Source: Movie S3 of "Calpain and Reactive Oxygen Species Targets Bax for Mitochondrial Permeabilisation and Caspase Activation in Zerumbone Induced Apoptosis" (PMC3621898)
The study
The authors treat cultured human cancer cells with zerumbone, a compound from the ginger Zingiber zerumbet already reported to be toxic to cancer cells, and use genetically encoded fluorescent probes in living cells to follow the signalling events it sets off.

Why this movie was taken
It follows calcium in the endoplasmic reticulum (ER). MCF-7 breast cancer cells express D1ER, an ER-targeted cameleon FRET probe. They were treated with zerumbone for 12 h, then imaged on a stage incubator (37°C, 5% CO2). Single panel showing the ECFP/EYFP ratio in false colour; the bar at left runs from magenta and blue (low, 0.5 marked) through green (1.0 marked) and yellow to red (high). For this probe, a higher ratio means less ER calcium. The caption gives 5 min intervals; the printed clock runs from 0 to about 19 h 25 min over 71 frames, so the file may not hold every time point. Clock zero is probably the start of imaging, not of treatment. No untreated control panel; no spatial scale bar seen.

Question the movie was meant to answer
Does ER calcium change in zerumbone-treated cells during imaging, and if so when and in which cells?

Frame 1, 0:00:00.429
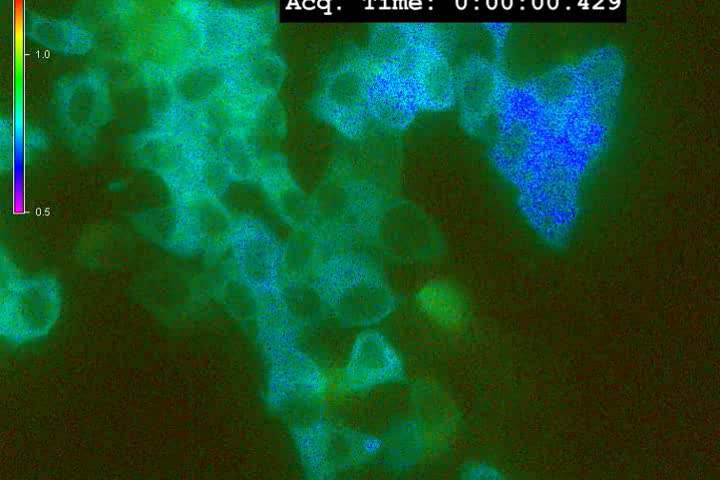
MCF-7 cells are epithelial breast cancer cells that grow in adherent islands, and each keeps a large calcium store in its ER. SERCA pumps load the store, while leak and IP3 receptors drain it; the calcium held there supports ER chaperones, and prolonged loss can trigger ER stress and death. D1ER sits in the ER lumen, where calcium drives its calmodulin and binding peptide together. This raises FRET from ECFP to EYFP, so store emptying raises the ECFP/EYFP ratio. The experiment asks whether zerumbone, an electrophile that might attack thiols on pumps or channels, eventually empties this store.

After about 12 h of drug, most cells still appear to hold ER calcium and remain spread and attached to neighbours, with ratios of roughly 0.7 to 0.87. The probe fills the cytoplasm around weaker nuclei, as expected for ER. Stores already differ between cells: the tapered cluster at one island's edge reads lowest, near 0.7, so its ER is probably the fullest, while most of the main island lies between 0.8 and 0.87. One rounded, isolated cell reads near 0.9 and may already be depleted or dying, although it is out of focus. D1ER's reported affinity differs several-fold between cell types (PMC5038697), so without calibration these ratios rank the cells rather than give concentrations. Weakly expressing cells drift toward the background ratio, near 1.0, and without an untreated control, partial depletion cannot be excluded.

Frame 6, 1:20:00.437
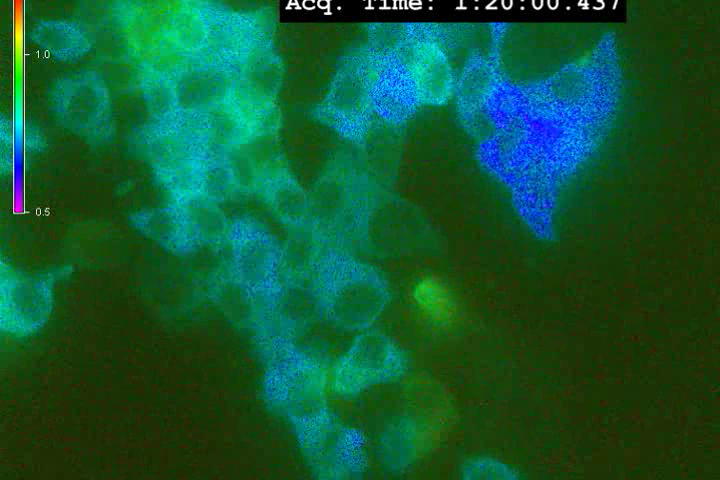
Most cells hold their ER calcium over these 80 minutes, so pump uptake probably still balances leak more than 12 h into treatment. The tapered cluster stays near 0.7, while most of the large island stays around 0.8 to 0.85. The clearest exception is one cell at the end of the small upper group. Its ratio creeps from about 0.78 to slightly above 0.8 while the cell beside it stays lower, suggesting at most a modest, cell-autonomous loss of store calcium. Slow pump impairment or a larger leak could produce this, but so could a change in cell thickness or focus.

The cells also keep remodelling their edges: the tapered cluster draws in and sharpens its tip, the triangular cell low in the main island broadens, and a cell at the far left extends a thin process. Such movement argues against widespread energy failure. The isolated rounded cell remains near 0.9 without detaching, so its high ratio is persistent rather than a passing calcium release.

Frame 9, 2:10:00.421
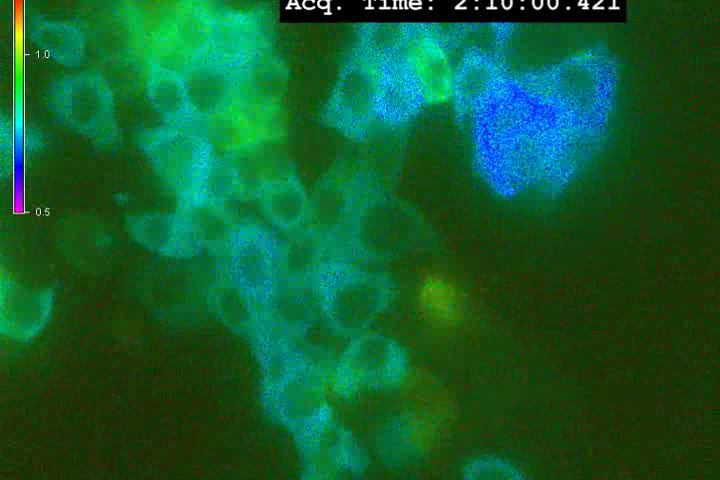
The cells' ER stores may be starting to lose calcium together: between 1:55 and 2:10 the ratio rises in nearly every expressing cell, including the tapered cluster, which moves from about 0.69 to 0.73. A drug acting on all cells could shift the pump-leak balance this way. However, fine detail softens across the whole field in the same step and the isolated rounded cell jumps from 0.9 to 0.97 as it blurs, so a focus shift is the likelier cause, and later frames must show whether the rise lasts.

The differences between cells are more convincing. The cell at the end of the small upper group continues its earlier climb to about 0.86, and a patch at the main island's inner edge reaches nearly 0.9, while their neighbours stay lower.

The tapered cluster steadily withdraws its tip into a blunt edge, and the far-left cell has retracted its thin process. Both remain attached, so this is probably actomyosin-driven retraction or weakened adhesion; the cluster's still-low ratio suggests that retraction does not require an empty ER.

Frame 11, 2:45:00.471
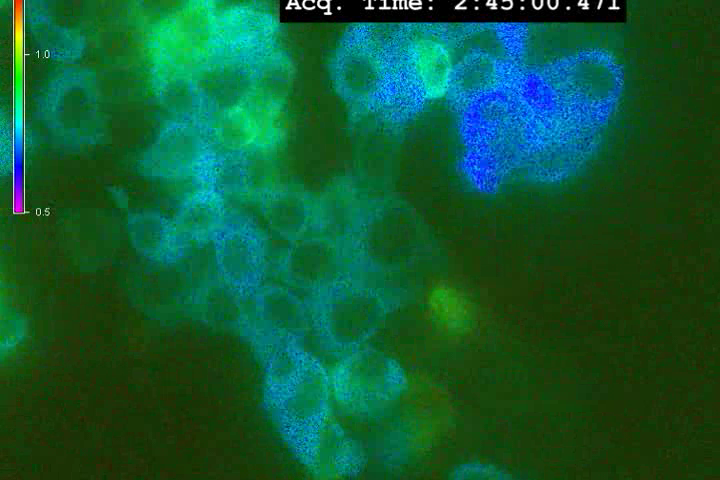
The cells have not entered a progressive, shared loss of ER calcium: the rise noted at 2:10 has partly reversed and then stopped. By 2:30 the ratio is already lower in most expressing cells, and by 2:45 the tapered cluster reads about 0.72, between its 0.69 before the step and its 0.73 peak, while the main island is back near 0.83. Pumps may have refilled part of the stores, but the isolated rounded cell dips too, from 0.97 to 0.94, and cell detail stays softer than before 2:10. A lasting focus change could therefore explain both the swing and the small offset that remains.

Differences between cells outlast it. The cell in the small upper group eases from about 0.86 to 0.83, so its earlier climb was not one-way, yet it stays well above its neighbours, as does the main island's inner-edge patch. These cells probably hold less ER calcium.

The tapered cluster's blunt edge remodels into a narrow protrusion beside a broad, rounded lobe, so these cells still drive active shape change while their stores look comparatively full.

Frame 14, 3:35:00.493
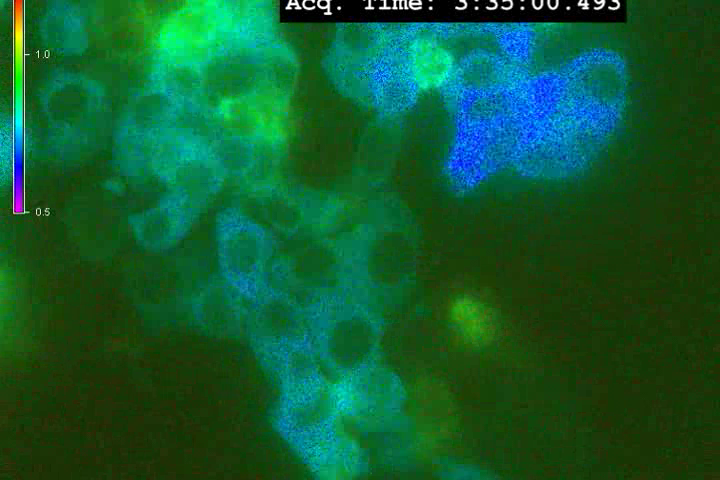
Most cells still keep their ER calcium stores through these 50 minutes. The tapered cluster stays near 0.72 even as it swings its narrow protrusion toward the main island. The cell in the small upper group keeps its higher ratio, around 0.83 to 0.85, while becoming more compact and round. Its neighbours do not follow, so any calcium loss remains local to that cell, although its thicker shape could also affect the reading.

The main island loosens instead. Between 3:00 and 3:20 its outer cell pulls back a pointed edge that had reached toward the isolated rounded cell, which shifts away over the same interval, so a weak attachment between them may have been released. A faint, probe-filled speck lies in the space by 3:35, probably a bit of the withdrawn tip. A gap also opens between two cells on the island's opposite side. Actomyosin tension or weakened adhesion could drive this, but MCF-7 islands also rearrange normally, so it cannot be ascribed to zerumbone. Slight ratio rises nearby, about 0.01 to 0.02, are too small to separate from cell movement.

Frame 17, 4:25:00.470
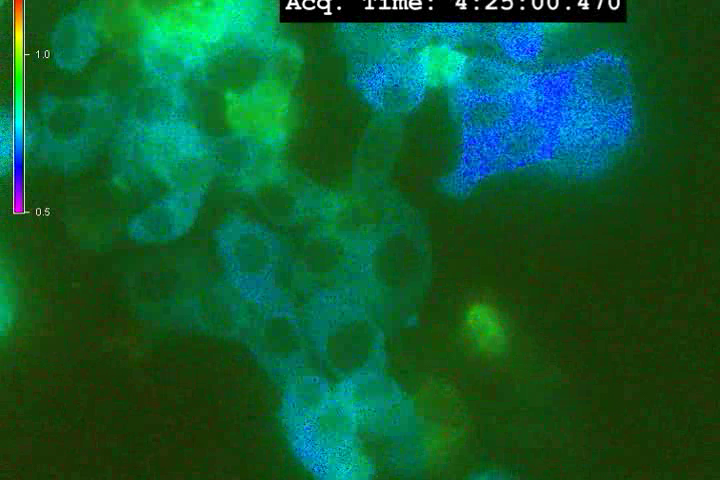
The cells still show no shared emptying of the ER. The tapered cluster stays near 0.72 and most of the main island around 0.8 to 0.86, so pump uptake probably still offsets leak in most of them.

The cell at the main island's inner edge stands out more. Between 3:50 and 4:10 its irregular high-ratio patch becomes a compact, evenly filled body near 0.88 to 0.9, and it keeps this level at 4:25. It has probably contracted or rounded with a relatively depleted store, but the ratio itself does not rise, and greater thickness could blur out its nucleus and affect the reading.

Rounding and a high ratio do not always progress together: the compact cell in the small upper group stays near 0.83 but broadens toward the tapered cluster by 4:25, so it remains capable of changing shape. The cluster meanwhile extends its narrow protrusion toward the main island and draws its free margin into a smooth concave arc, typical of an actomyosin-tensioned edge between adhesions.

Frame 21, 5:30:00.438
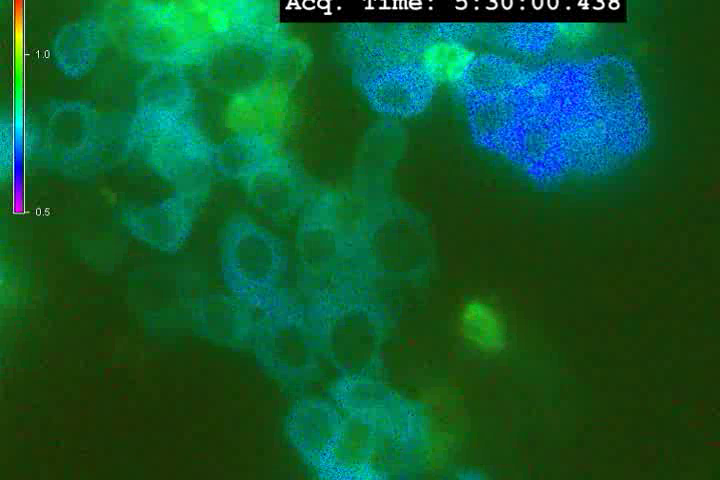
The cells still hold their ER calcium, with no sign of loss spreading through the main island. Its upper end stays at about 0.84 to 0.86 between 4:25 and 5:30, and the patch above 0.88 there does not grow. The lower end stays near 0.82 and the tapered cluster near 0.72. The differences between cells are therefore stable rather than widening, which suggests each cell's pumps and leak have settled at their own balance.

The tapered cluster abandons its protrusion: the tip thins by 4:40 and is withdrawn by 5:00, leaving a faint remnant where it had reached, probably membrane still stuck to the substrate. Adhesion there likely failed under actomyosin tension. The free edge then rounds outward, and by 5:30 the cells push out a new blunt point elsewhere, without any shared rise in ratio. Several nuclei show as weaker areas inside the cluster, so it holds at least three cells.

The compact inner-edge body stays near 0.9 and softens in outline, so it has not progressed further toward depletion.

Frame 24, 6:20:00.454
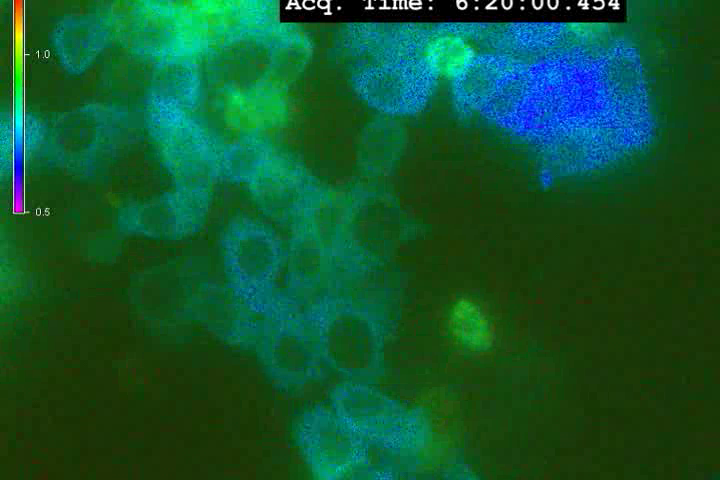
The tapered cluster keeps its ER calcium through another adhesion failure. Its new point narrows until 6:05, then the cell body pulls back quickly, leaving by 6:20 a small probe-filled remnant at the old tip, joined by at most a thin strand. The remnant's low ratio suggests it still carries filled ER. Actomyosin tension probably outpaced detachment there, as in the earlier withdrawal. The cluster's centre dips to about 0.67 as the cells gather, which argues against calcium loss, though greater thickness could deepen the reading.

The main island's upper end stays near 0.85, so its cells also keep the balance seen earlier. The compact cell in the small upper group rounds up again near 0.85, and the inner-edge body holds near 0.9. The island's outer cell narrows and draws its smooth margin into a short point, again without a clear ratio change.

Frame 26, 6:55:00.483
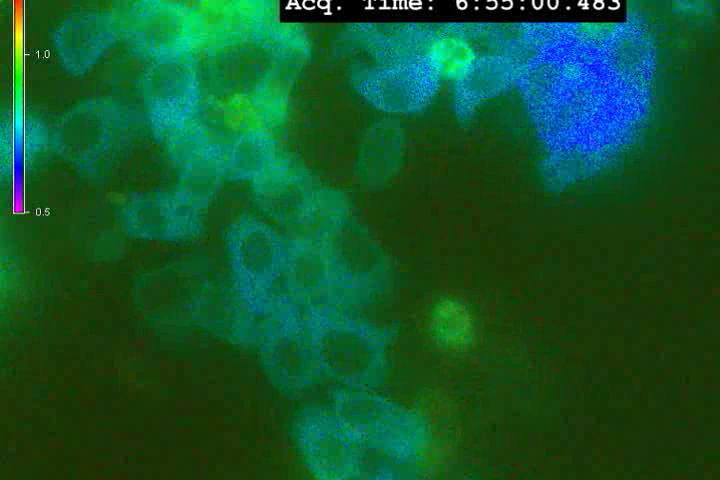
The tapered cluster keeps its ER full while pulling itself together. Its flank facing the small upper group withdraws by 6:40, and a deep notch opens between them by 6:55, leaving the adjoining cell with a short, pointed foot. The cluster's far end becomes a blunt point over the same period, and its core stays near 0.68. The small remnant is no longer distinct by 6:40, so it may have been reabsorbed or covered by the advancing edge. Contraction and edge extension probably continue together, without detectable calcium loss.

The inner-edge body behaves differently: small spots appear along its side by 6:40, and its high-ratio area is only about half as large as at 6:05, though what remains still reads about 0.9. This could be a depleted cell starting to bleb or fragment, but overlap with the neighbour's edge makes that a guess, and its ratio does not climb.

Elsewhere, the main island's outer cell retracts its point and an oval cell beside it separates from its neighbours, again with little ratio change.

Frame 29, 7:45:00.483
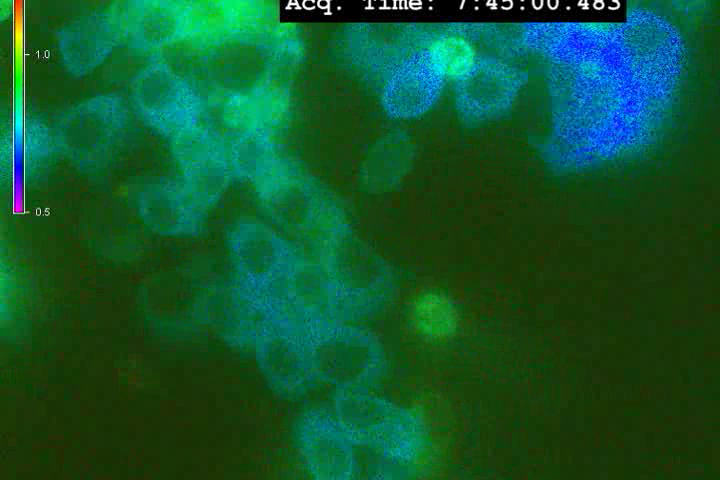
The cells still show no general loss of ER calcium; the main event is the tapered cluster separating from the small upper group. The adjoining cell draws in its pointed foot and becomes a compact polygon with a clearer nucleus. It keeps a narrow contact with the cluster at 7:30, but by 7:45 a gap lies between them, probably because tension outpaced cell-cell adhesion.

The cluster withdraws its tip and bulges along its opposite margin. Its lowest ratios, near 0.68, narrow to a crescent on that outer side, while its inner flank rises to about 0.73. Flattening or redistribution of the ER could explain this as well as a slight local calcium loss.

The inner-edge body does not continue toward fragmentation, which weakens my earlier guess: its high-ratio patch shrinks by 7:30 and has gone by 7:45, leaving an area near 0.85. Store refilling or altered cell overlap could explain that. The isolated rounded cell moves back toward the main island, its ratio still near 0.9.

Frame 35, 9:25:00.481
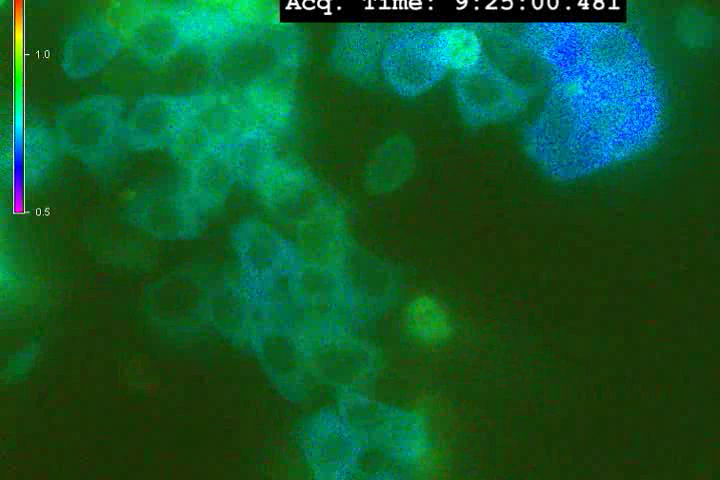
The cells may be starting a slow, shared loss of ER calcium, though it is very small. The tapered cluster's lowest-ratio crescent breaks up from about 8:20, and its typical reading creeps from about 0.715 at 7:45 to 0.73 at 9:25. The main island moves just as little, from about 0.84 to 0.85, and the oval cell in the small upper group stays near 0.75 to 0.77. Unlike the swing around 2:10, the cluster's change builds gradually, as expected if leak slightly exceeds pump uptake. Faster bleaching of EYFP than ECFP, or flattening of the cells, could move the ratio this much, and there is no control to exclude it.

The cells remain motile. The cluster advances a broad lobe toward the small upper group while withdrawing its opposite margin, so it shifts as a body. The polygonal cell extends a point that nearly reaches the cluster by 9:25, so their separation was not permanent withdrawal. The inner-edge body blends into its neighbours without fragmenting further.

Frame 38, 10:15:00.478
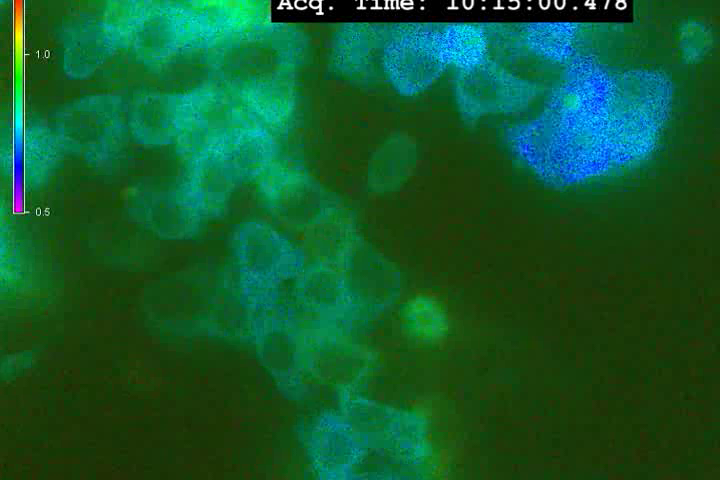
The cells' slow change suspected at 9:25 barely progresses: the tapered cluster's typical reading goes only from about 0.73 to 0.735, and the oval cell in the small upper group stays near 0.75. The cluster is becoming uneven instead. Its outer flank spreads into a blunt corner and rises from about 0.71 to 0.74 or 0.75, probably because that cell holds less calcium or has thinned, while the lobe facing the polygonal cell falls slightly, to about 0.72 to 0.74. Opposite drifts within one cluster do not fit uniform EYFP bleaching.

The compact cell beside the oval one changes most. It holds about 0.8 until 10:00 and reads 0.74 by 10:15, in the same place and equally bright. Its pump may have refilled the store, so its earlier loss was probably not terminal. But it also broadens against the oval cell, and so abrupt a drop could instead mean that a rounded, high-ratio body lying over a fuller cell moved away or flattened.

The cells stay motile. The cluster withdraws its upper margin into a notch, leaving a separate low-ratio cell above it, while pushing its lobe toward the polygonal cell. A small round body inside the cluster, near 0.78, becomes more distinct, possibly a vesicle or an engulfed fragment.

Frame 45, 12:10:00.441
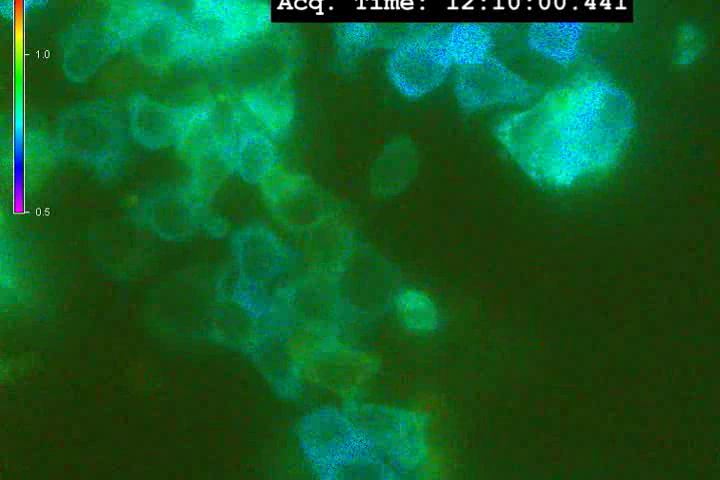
The tapered cluster now loses ER calcium, the first large and sustained fall in any cells here. It holds near 0.74 until 10:50, reads about 0.77 by 11:05 and 0.79 by 11:20, then slows to about 0.8 by 12:10. The bright cell of the small upper group stays at 0.74 and its oval neighbour at 0.75 to 0.76 throughout, so a focus shift or bleaching explains this poorly. Pump failure or greater leak probably lets the store run down over half an hour or more, too slow for a single release pulse; acid quenching of EYFP could also contribute.

The cluster contracts as the ratio climbs: its outer corner withdraws and the margin rounds by 11:40. Depletion and contraction could share a cause, such as early injury, but their timing cannot show which drives the other. By 12:10 the flank facing the main island reads highest, about 0.82 to 0.84, and the outer flank about 0.79, so the outer flank's higher ratio at 10:15 did not mark the part that would lose most.

Elsewhere, a gap opens within the main island, where the middle cells reach only about 0.86. The isolated rounded cell, touching the island again, falls from about 0.88 to 0.85, so its high ratio was not fixed.

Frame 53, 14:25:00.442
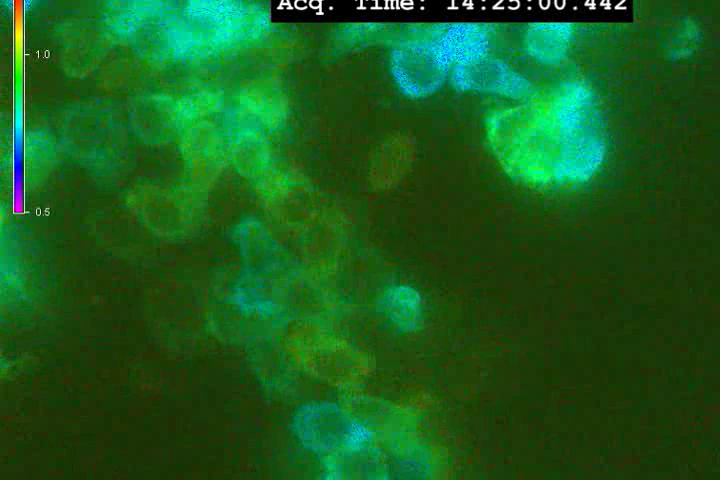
The cluster that was tapered keeps losing ER calcium, but one part goes well ahead of the rest. Its flank facing the main island climbs from about 0.82 to 0.87 by 13:35 and then holds, whereas the outer flank stays at 0.8 to 0.82. A sharp boundary separates them, suggesting adjacent cells with separate stores, each failing on its own schedule. The cluster also contracts into a compact, rounded mass, so store loss and shape change still go together.

Depletion probably now reaches the main island too. From about 12:45 many middle and left-hand cells rise, some from 0.85 to about 0.93 by 13:50 and without reversing, although their probe signal does not dim. One lower-end cell rises from about 0.89 to 0.94, while the island's uppermost cells stay at 0.82 to 0.83. The bright cell of the small upper group stays near 0.75, but the cell above the cluster rises from 0.76 to 0.82. The isolated rounded cell stays near 0.85. Such unevenness fits poorly with bleaching alone, and suggests pumps falling behind leak in individual cells. Weakly expressing cells remain unreliable: the faint oval cell in the open space climbs to 0.98, but that is also the background's ratio.

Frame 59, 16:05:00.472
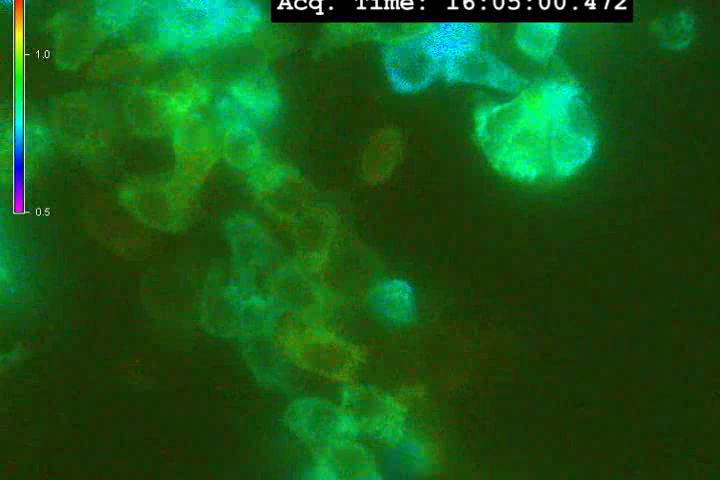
The cluster's outer flank may now be starting to lose ER calcium too, which would fit neighbouring stores failing on separate schedules. It stays at 0.81 to 0.82 until about 15:30 and is only slightly higher, about 0.83, by 16:05, with the clearest rise next to the boundary. A seam resolves along that boundary, as expected between adjacent cells. The flank that rose first eases only from about 0.87 to 0.86, so the gap between them narrows from roughly 0.06 to 0.03. That flank shows two weaker, nucleus-like areas, so it probably contains more than one cell. The rounded cluster remains attached without obvious fragmentation.

Loss also reaches cells at the main island's lower end, from about 0.86 to 0.89, while the middle cells level off near 0.93. The cell above the cluster rises further, to about 0.85, and the small upper group's oval cell from 0.77 to 0.8. The group's bright cell stays near 0.77 and the cell linking it to the cluster at 0.82 to 0.83. The isolated rounded cell stays near 0.85. Cells under the same illumination therefore still rise at different times and by different amounts, which fits separate pump-leak balances better than bleaching alone.

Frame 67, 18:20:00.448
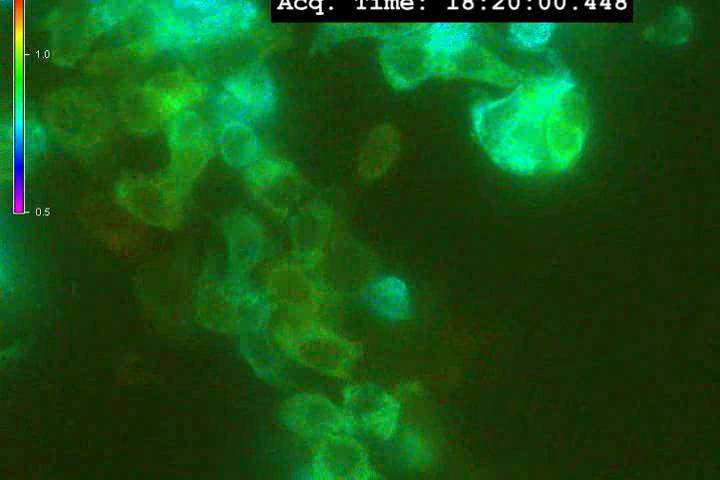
The cluster's two sides now exchange roles: the outer flank becomes the more depleted, while the flank that rose first may regain a little ER calcium. The outer-flank cell climbs from about 0.83, matches its neighbour around 16:40 to 17:00, and reaches 0.88 by 17:45 as a rounded body with a clear seam. The first flank drifts from 0.86 to 0.84. These opposite trends across one boundary support separate pump-leak balances, although the fall is small and changing overlap or thickness could contribute.

The small upper group now loses calcium as well. Its oval cell rises from 0.8 at 16:05 to 0.86 by 18:20, and its bright cell, which had kept its store longest, from 0.77 to 0.82. The cell linking them to the cluster climbs from 0.83 to 0.88. Much of this begins at about 16:20 rather than at the end of the interval. The cell above the cluster instead falls from about 0.85 to 0.82, perhaps refilling. The main island's lower-end cells stay near 0.9 and the isolated rounded cell near 0.84. Depletion therefore reaches more cells unevenly, without visible fragmentation or detachment.

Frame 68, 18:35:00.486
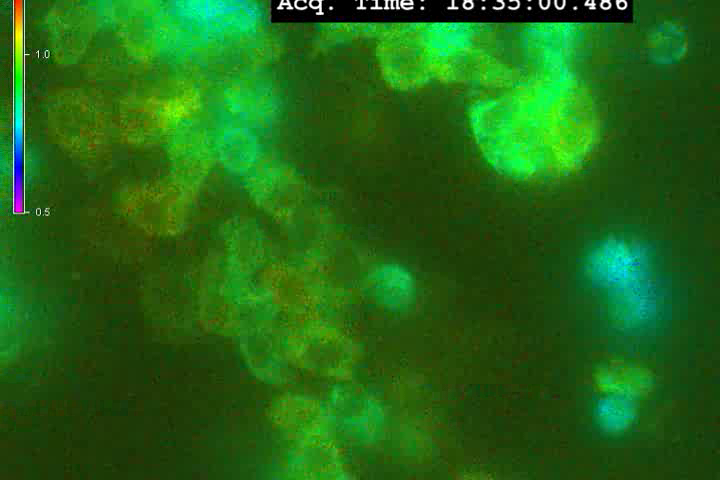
Loosely attached or detached cells now drift into the open space beside the cluster: two groups of rounded bodies, absent at 18:20, lie there by 18:35. Cells could not grow or crawl there in 15 minutes, so they probably came loose elsewhere and were carried in, as dying cells often are, though detachment alone does not prove death. Most read about 0.81 to 0.83, while one end of the lower group reads about 0.9. Most are therefore below many of the attached cells, so detachment does not seem to require the emptiest ER, although blur makes these values rough. The faint oval body between the cluster and the main island also nearly vanishes, perhaps having floated off.

The attached cells' ratios rise together by about 0.04 to 0.08, including in the small upper group and the isolated rounded cell. The cluster's two sides reach about 0.9 and 0.95 and its seam fades. Shared calcium loss is possible, and the extra background light alone looks too weak to lift such bright cells this far. But the background brightens by about half and fine detail drops sharply in the same step, and the smaller focus step at 2:10 also raised the ratio everywhere. A focus jump or medium disturbance, which would also carry in loose cells, is therefore the likelier cause.

